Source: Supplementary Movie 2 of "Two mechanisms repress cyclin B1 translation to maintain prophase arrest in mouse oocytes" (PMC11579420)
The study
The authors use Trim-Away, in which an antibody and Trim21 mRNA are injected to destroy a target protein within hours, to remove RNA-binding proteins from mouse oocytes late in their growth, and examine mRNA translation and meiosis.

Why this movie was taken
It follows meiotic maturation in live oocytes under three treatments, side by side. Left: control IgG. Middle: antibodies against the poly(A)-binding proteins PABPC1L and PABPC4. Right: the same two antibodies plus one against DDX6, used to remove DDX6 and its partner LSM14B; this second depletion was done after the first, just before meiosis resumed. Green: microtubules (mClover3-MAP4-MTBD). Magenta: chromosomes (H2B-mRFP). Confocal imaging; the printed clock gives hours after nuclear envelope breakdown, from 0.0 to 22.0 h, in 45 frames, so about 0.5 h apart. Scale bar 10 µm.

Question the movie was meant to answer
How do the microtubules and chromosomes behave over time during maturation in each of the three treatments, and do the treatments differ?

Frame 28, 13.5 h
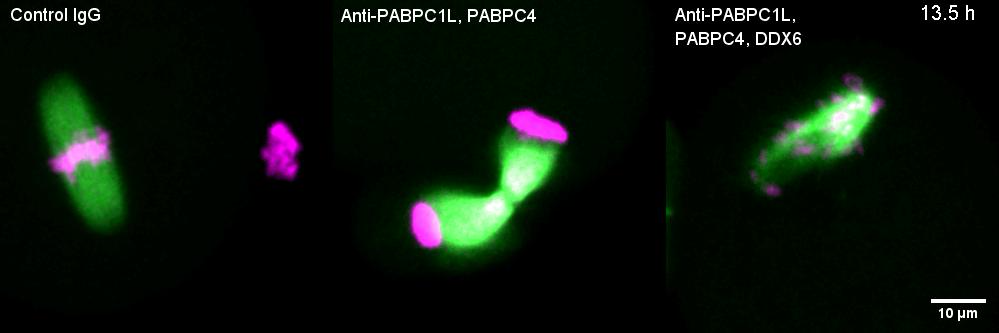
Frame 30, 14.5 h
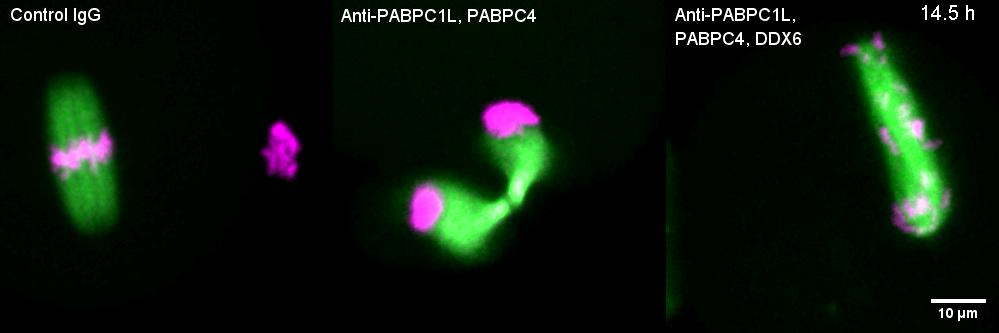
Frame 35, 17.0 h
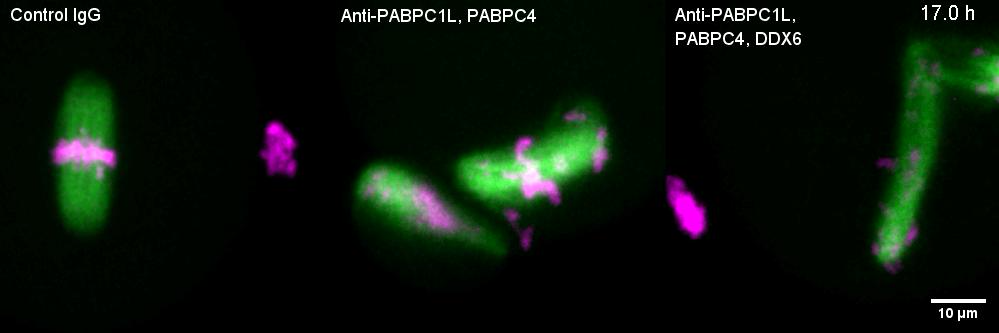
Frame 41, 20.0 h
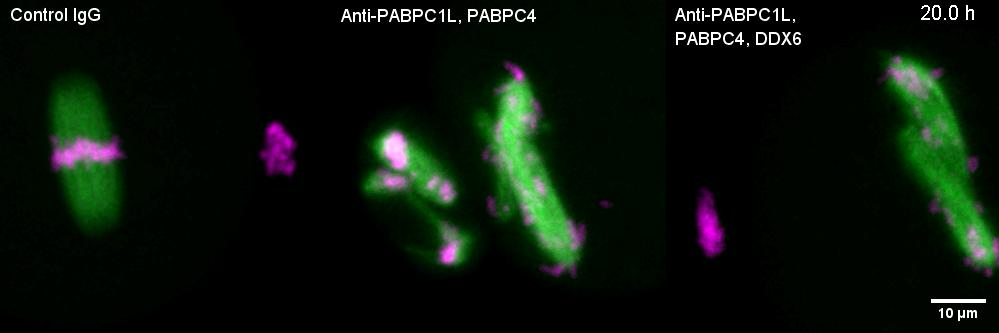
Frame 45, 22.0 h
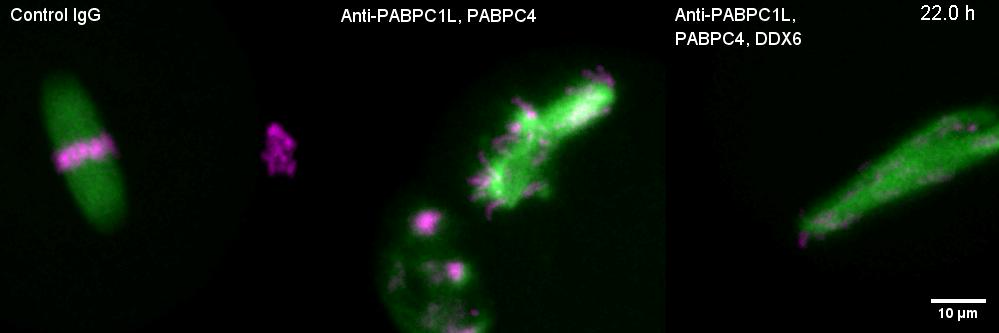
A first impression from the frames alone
The small, slender H2B bodies in meiosis II may be single chromatids, so sister cohesion may be lost early. Seen: after the smooth-clump stage, both depleted eggs show many small, thin H2B bodies sticking out all around the spindle. They look smaller and dimmer than the meiosis I bivalents and never form a plate, whereas the control's chromosomes line up in a stable band. Established: a meiosis II chromosome is smaller than a bivalent, but paired sisters can bi-orient, while single chromatids cannot align stably. Inference: prolonged low CDK1 after anaphase I, or lingering separase activity, could remove centromeric cohesin. This would turn the alignment failure into a cohesion defect, not only an attachment defect. Bodies cannot be counted reliably in these projections.

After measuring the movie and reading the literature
Scattered meiosis II chromosomes: paired or single, unresolved
In 2 of 2 filmed eggs that lost two RNA-binding proteins (one of them also lost DDX6), the chromosomes of the second meiotic division stay strewn along the spindle as small slender pieces, but size, number and brightness cannot say whether they are normal pairs or prematurely split halves.

In the second meiotic division a chromosome is a pair of sister chromatids joined at the centromere. Paired sisters can be pulled from both poles and line up; split sisters cannot do so stably. The first reader saw small, thin H2B bodies strewn along the spindle in both depleted eggs and asked whether sisters had already come apart. The deciding tests, centromere pairing on spreads and counts in z-stacks, cannot be run on this projected movie, and no movie here contains known single chromatids for calibration. The answer is therefore open.

The scatter is real in 2 of 2 depleted eggs. The middle third of the spindle holds 0.84-1.00 of the chromosome signal in the control at 8 of 8 frames, but 0.16-0.45 in the triple-depleted egg at 18 of 18, from 13.0 h on. The egg lacking only the PABPCs gathers 0.53-0.74 there for 2.5 hours, then loses it. Movie 1's one DDX6-only egg makes a normal plate.

Scatter does not identify single chromatids: early in the control's own meiosis I, intact bivalents are spread just as far (0.26).

The other measurements disagree. For pairs: a body has 0.42-0.44 of the same egg's bivalent brightness, nearer a pair's 0.5 than a chromatid's 0.25, and peak counts are not doubled against each egg's own bivalents. For singles: bodies are narrower than known pairs in every setting, by 3-15% with green bleed-through removed and up to 25% without; against known pairs in control and DDX6-only eggs they carry about half the share of signal, and more peaks are found. Lengths overlap. Splayed arms of one pair can also look like two rods.

I weakly favour paired chromosomes failing to congress on a misbuilt spindle (about 50%), with early sister separation at about 40%. Separase that cyclin B1 cannot restrain splits sisters at this transition (PMC12436617), and the eggs enter meiosis II late from a smooth clump. But CDK1 activity after anaphase I was not found measured in the paper, which reports that PABPC loss raises short-tailed and lowers long-tailed translation in prophase. Low CDK1 is inference.

The paper shows these chromosomes in Fig. 7c and scores MII spindle defects in all 39 and all 37 depleted oocytes, without raising cohesion in what I read. Similar scatter is known after Rec8 removal (PMC9858517). What remains new is only the untested link from PABPC loss to cohesion.

Spreads with centromere and REC8 staining soon after anaphase I would decide: about 20 paired centromeres refute the idea; about 40 singles support it.

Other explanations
(1) Precocious sister separation in all or many chromosomes (the reader's reading): about 40%. For: every measurement listed as against the favoured reading; pole-ward accumulation in the triple egg (outer third up to 0.65) and gathering then dispersal in the PABPC egg; a smooth clump and, by eye, MII spindles at about 3 h after anaphase against about 2 h in the control; mechanism precedent in PMC12436617. Against: same-egg intensity and same-egg counts; no centromere, REC8, SGO2 or CDK1 measurement; in that precedent loss of securin alone gave hardly any separation.
(2) Altered compaction after a brief interphase-like state, making dyads thinner: about 20%, compatible with either reading. For: smooth clump stage; CDK1 loss at MI exit decondenses chromatin (PMC4418673). Against: no decondensed nucleus is seen.
(3) Pure imaging effect (projection, half-hour sampling, green bleeding into red, saturation, fading): explains part of the smaller/dimmer look and the spread between settings, but not the missing plate; about 5% as the whole story.
Rival 2 overlaps the others, so the figures do not sum to 1.

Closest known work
Nearest opened: PMC12436617: separase that cyclin B1 cannot inhibit gives many single chromatids by MII but not just after MI, shown on spreads. Same mechanism as proposed here; different perturbation, and proven there. Left as new: only whether PABPC loss leads to it, which is untested.
Also opened: PMC9858517: partial Rec8 Trim-Away scatters H2B-labelled chromatids from the MII equator; same look, cohesin removed directly. PMC6868374: Zar1/2-null oocytes, with poor cyclin B1 translation, stall at telophase I without an MII spindle; translation defect at the same step, no single chromatids in the passages read. PMC5612927: Mps1 inhibition gives single sisters right after MI through mislocalised Sgo2; early anaphase alone does not. PMC4418673: low cyclin B1 at MI exit gives nuclei instead of MII.
Abstract only: PMC5454377, low securin at MI exit and early sister separation in aged oocytes; PMC10245037, PABPC1L variants and oocyte maturation arrest. No paper testing cohesion after PABPC loss came up in checks.

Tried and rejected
Local-maximum counts: 14-20 read for 20 dyads, 15-31 for 20 bivalents, so 20 and 40 cannot be separated; the first version counted caption text in the triple panel and those counts were dropped. Intensity: same-egg and control-based comparisons point opposite ways. Enlarged crops for V-shaped pairs: too smoothed to see centromeres. Scatter as evidence of single chromatids: rejected, since MI bivalents scatter equally. My earlier statement that the bodies are 'no shorter' than dyads is withdrawn: it fails against Movie 1 control dyads in some settings. Repeated frames: none, every consecutive pair differs.

